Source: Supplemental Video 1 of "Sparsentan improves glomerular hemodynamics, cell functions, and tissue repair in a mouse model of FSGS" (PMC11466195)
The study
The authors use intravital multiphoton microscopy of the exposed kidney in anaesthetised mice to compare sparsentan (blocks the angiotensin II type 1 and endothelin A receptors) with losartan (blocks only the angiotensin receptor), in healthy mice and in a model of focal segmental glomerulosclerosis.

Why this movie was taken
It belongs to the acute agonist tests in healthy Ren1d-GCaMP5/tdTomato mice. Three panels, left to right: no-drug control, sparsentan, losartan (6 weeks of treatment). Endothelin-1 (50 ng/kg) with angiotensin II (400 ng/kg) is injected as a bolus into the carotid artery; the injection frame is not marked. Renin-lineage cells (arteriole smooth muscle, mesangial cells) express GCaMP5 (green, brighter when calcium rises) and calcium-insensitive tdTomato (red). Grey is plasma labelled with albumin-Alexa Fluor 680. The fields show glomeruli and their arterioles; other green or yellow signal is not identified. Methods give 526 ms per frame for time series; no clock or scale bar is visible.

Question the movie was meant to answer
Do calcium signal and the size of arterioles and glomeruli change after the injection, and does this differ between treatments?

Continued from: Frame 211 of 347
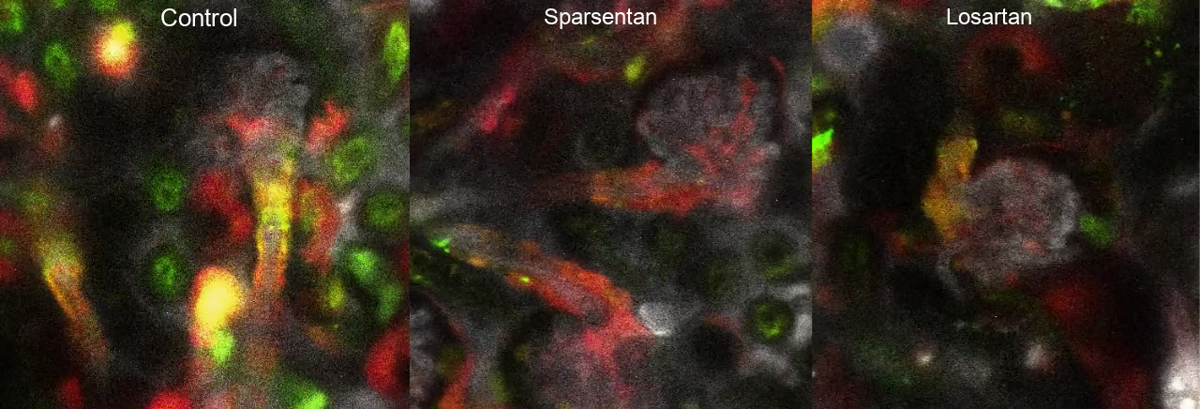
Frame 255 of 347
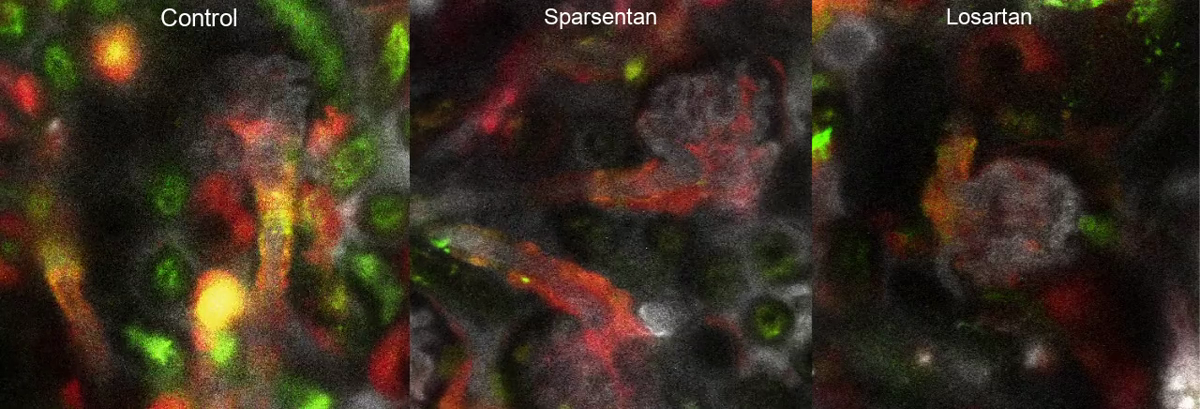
The arteriolar muscle keeps clearing calcium while mechanical recovery stays incomplete. Over about 23 s, the control arteriole's middle and glomerular end lose GCaMP5 signal relative to tdTomato, though the middle remains the brightest part of the wall. Plasma still fills the lumen below it, up to the calcium-bright band, but no clear lumen shows beyond that toward the tuft. Waning calcium entry with continued pumping is the likely cause, leaving enough calcium or phosphorylated myosin to hold local tone. Tuft plasma is back at its resting level.

Early in this interval the small flanking cell beside the arteriole fires again: GCaMP5 rises and falls within about 6-7 s while tdTomato barely changes and the adjacent muscle does not follow. This third rise, long after the agonist wave, suggests a recurrent, cell-autonomous calcium transient.

In the last 4 s, a bright irregular body appears beyond the very bright unidentified body, together with an elongated tubule-like profile beside the tuft. Their joint arrival favours a focal shift over a calcium response, so the last small drop in arteriolar GCaMP5 may also be partly focal.

The losartan arteriole drifts toward tdTomato but stays narrow beside a perfused tuft. Sparsentan arterioles remain tdTomato-dominated and open.

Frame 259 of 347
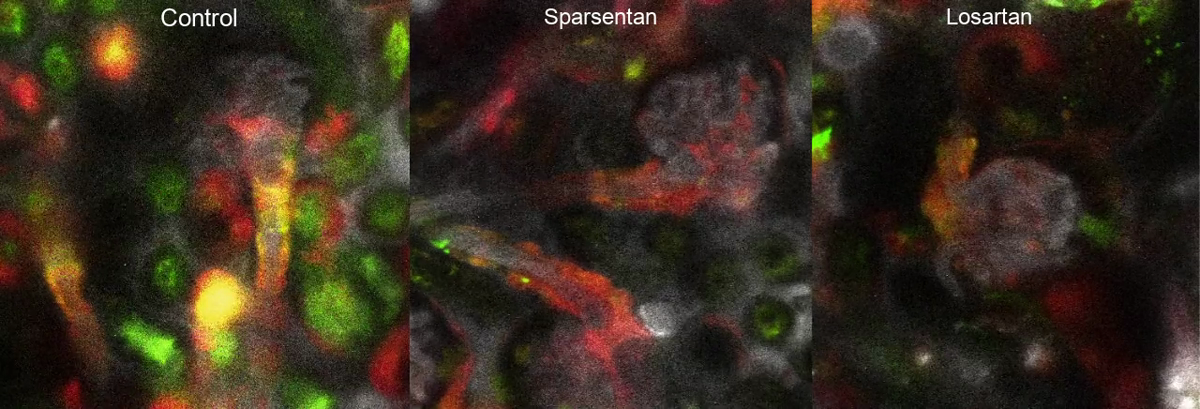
Tubules beside the control arteriole change abruptly, while the vessel itself holds its partly recovered state. Within about 1 s, two rounded profiles appear: one in the hollow that the tdTomato-positive strand had closed over since the constriction, the other, larger, below. Over the same interval the elongated profile by the tuft fades and its neighbour blurs. The strand's own signal gives way to the new profile in the hollow, as it would if a tubule lumen were being re-inflated by returning filtrate carrying fluorescent material. Profiles gained and lost together could also mean local tissue movement, possibly from breathing. The source of the new signal is unidentified; it does not look like a calcium wave, because it fills rounded profiles rather than the reporter-positive wall.

The arteriolar middle stays GCaMP5-bright without a clear lumen, and plasma still fills the stretch below, so there is no new agonist response. Losartan's arteriole remains narrow and sparsentan's remain open, both essentially unchanged.

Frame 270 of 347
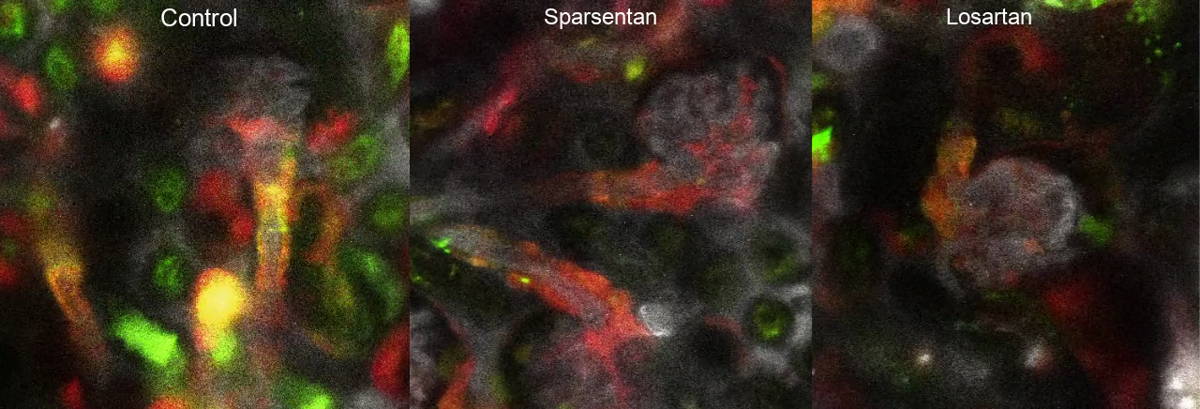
The tubule beside the control arteriole is probably reopening while the arteriole stays on its slowly falling calcium plateau. Within about 5 s the profile in the strand's hollow fades to a dark centre, and the larger one below dims more gradually to a patchy rim. The strand again curves around an open, dark space, much as it did before the agonist, and the tdTomato signal that had filled that space is gone. Filtrate distending a collapsed lumen would restore this shape, in keeping with the capillary plasma that returned earlier; tubules slipping back through the optical plane could look similar. Neither needs a calcium signal in those cells. The strand is therefore probably tubule wall. It turns more mixed in GCaMP5 and tdTomato at the end, as a weak calcium rise or the same shift would.

The arteriole's middle remains GCaMP5-bright, and plasma still fills the stretch below it, so tone is held without a new wave.

The losartan tuft stays steady in size beside an unchanged, narrow arteriole. Sparsentan arterioles stay tdTomato-dominated and open.

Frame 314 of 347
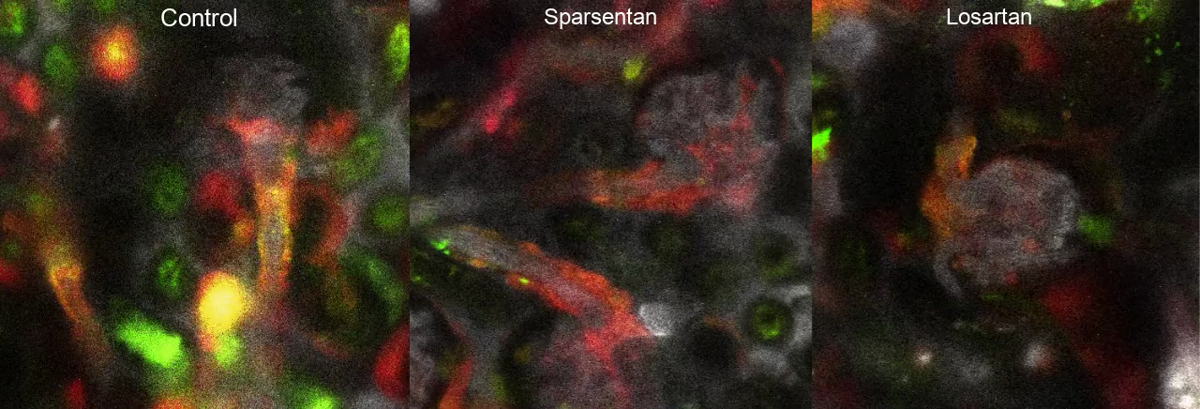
The control arteriole's last calcium-bright segment is fading, but the vessel stays narrower than at rest. Over about 23 s, the GCaMP5-bright band crossing its middle shrinks and dims, and the plasma column beneath it becomes better defined between thinner walls and can be followed closer to the tuft. Some bright spots remain in the wall, and just below the tuft the lumen is still unclear. Calcium clearance is probably letting myosin phosphatase release some tone here, last where calcium stayed highest. The outer width does not grow, however, so the clearer lumen may owe as much to the fading wall signal as to dilation.

In the last 4-8 s, the small flanking cell beside the arteriole gains GCaMP5 relative to tdTomato again, first at one edge, then more widely, after a much weaker rise about 17 s earlier. With the arteriole itself fading, this is probably a recurrent local transient rather than a new agonist wave. The strand opposite returns to mostly tdTomato around its open hollow, so its mixed signal did not last.

The losartan arteriole remains narrow, its calcium signal only modestly above rest and its tuft steady. Sparsentan arterioles remain tdTomato-dominated, with open plasma lanes.

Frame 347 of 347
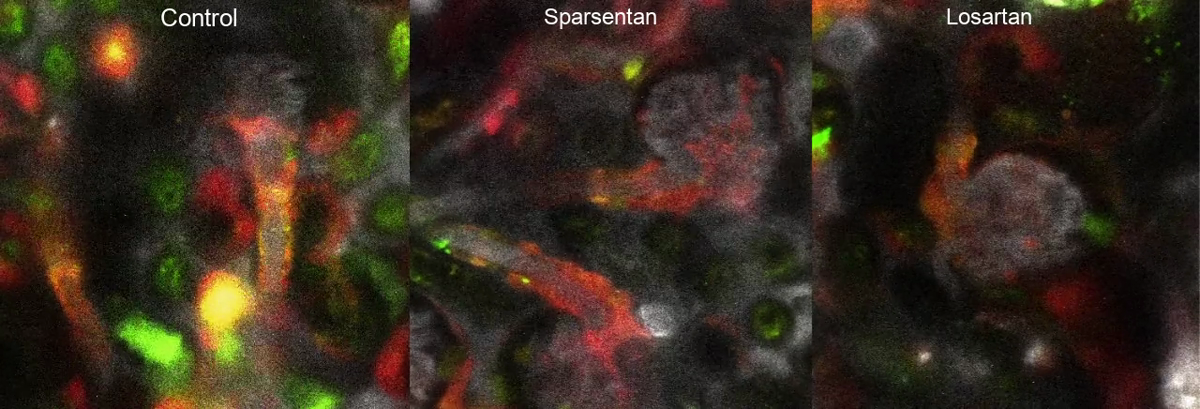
The small flanking cell beside the control arteriole ends its calcium rise: GCaMP5 falls within about 3-4 s and the cell is almost purely tdTomato by 6 s, where it stays. This repeats its earlier brief rises, while the adjacent muscle neither follows nor contracts, so the cell probably cycles calcium on its own. The arteriole keeps its plasma column open between thin walls of mixed GCaMP5 and tdTomato, so its partial recovery has held for these 17 s, though the stretch away from the tuft remains about a quarter narrower outside than at rest. A small bright band remains across it just below the tuft, where calcium or tone has probably not fully resolved. The neighbouring vessel's bright patch at the sharp border also dims.

The losartan arteriole ends about 15% narrower along its upper stretch and only slightly calcium-raised, with its tuft nearly back to its first size. The sparsentan arterioles end at their resting GCaMP5 level and open. Across the movie, sparsentan thus left a calcium rise without visible closure, whereas control and losartan vessels constricted, as blocking the endothelin arm too would predict. With one field per treatment and unmarked injection times, this is illustrative only.

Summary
Arteriolar muscle sets glomerular inflow and outflow resistance. Angiotensin II and endothelin-1 are known to raise its calcium through Gq, which activates myosin and shortens the cells. At 526 ms per frame, GCaMP5 rose under sparsentan at about 11 s, in mesangial cells first and then in arteriolar muscle, under losartan at about 19-20 s, and in the control at about 22 s. The control muscle closed on its plasma column within a few seconds, the tuft dimmed briefly and the peritubular capillaries emptied. Flanking reporter-positive cells, probably tubular, fired brief transients (about 25-35 s), and a tubule-like hollow beside the arteriole closed.

The control vessels reopened at about 37-40 s, with plasma returning to tuft and then capillaries, and narrowed again by about 46 s. Capillary plasma largely returned by about 110 s and the hollow reopened by about 140 s, probably as filtration recovered. Calcium fell slowly to near rest, but the stretch away from the tuft ended about a quarter narrower than at the start. The sparsentan muscle was close to resting GCaMP5 by about 80 s and its lumens stayed open. The losartan arteriole lost its visible lumen, narrowed by about 15-20% along its upper stretch and recovered calcium gradually. Its tuft dipped in plasma about every 16 frames for five cycles. The losartan panel repeats every third image, so its seconds are uncertain.

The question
The movie answers partly. Arteriolar calcium rose under all three conditions (frame 58 against frame 1). Relative to tdTomato, the peaks were of similar order; duration differed more, with sparsentan largely over by frame 152 while the control and losartan rises outlasted it. Outer calibre fell by about a third in the control (frames 54-66) and recovered incompletely, fell less under losartan and stayed within about 5% under sparsentan. Glomerular size is only partly resolved: the losartan tuft dipped repeatedly (frames 44-109) and ended near its first size, the sparsentan tuft outline changed little, and the control tuft is only partly sectioned, its plasma area falling, then exceeding rest, then returning by about frame 260. Focal shift may contribute. One field per treatment and unmarked injection times prevent statistical or latency comparisons.

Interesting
1. Sparsentan mesangium and arterioles raised calcium without visible closure (frames 22-114). The rise may have been too brief, or myofilament sensitisation through Rho-kinase may have been lost. The mismatch is fairly clear, its cause unknown. Ratiometric calcium and diameter in the same segments, with phospho-myosin staining and a Rho-kinase inhibitor in untreated mice, would separate these.

2. The losartan tuft lost and regained about a fifth of its plasma signal rhythmically after constriction (frames 44-109), while both arteriolar reporters brightened. Vasomotion or a myogenic oscillation is possible, and so is slow breathing movement. I am confident of the rhythm, not of its cause. Recording ventilation and arterial pressure together with line-scan blood flow would decide.

3. One small flanking cell fired repeatedly (near frames 51, 109, 220, 278 and 310) while the muscle held a slowly falling plateau. Cells of this kind curve around hollows and may be collecting-duct cells of renin lineage, the largest such group in adult kidney (PMC11395489). The repeats are clear, the identity is not. Aquaporin-2 and PDGFRβ staining with volumetric imaging would test it.

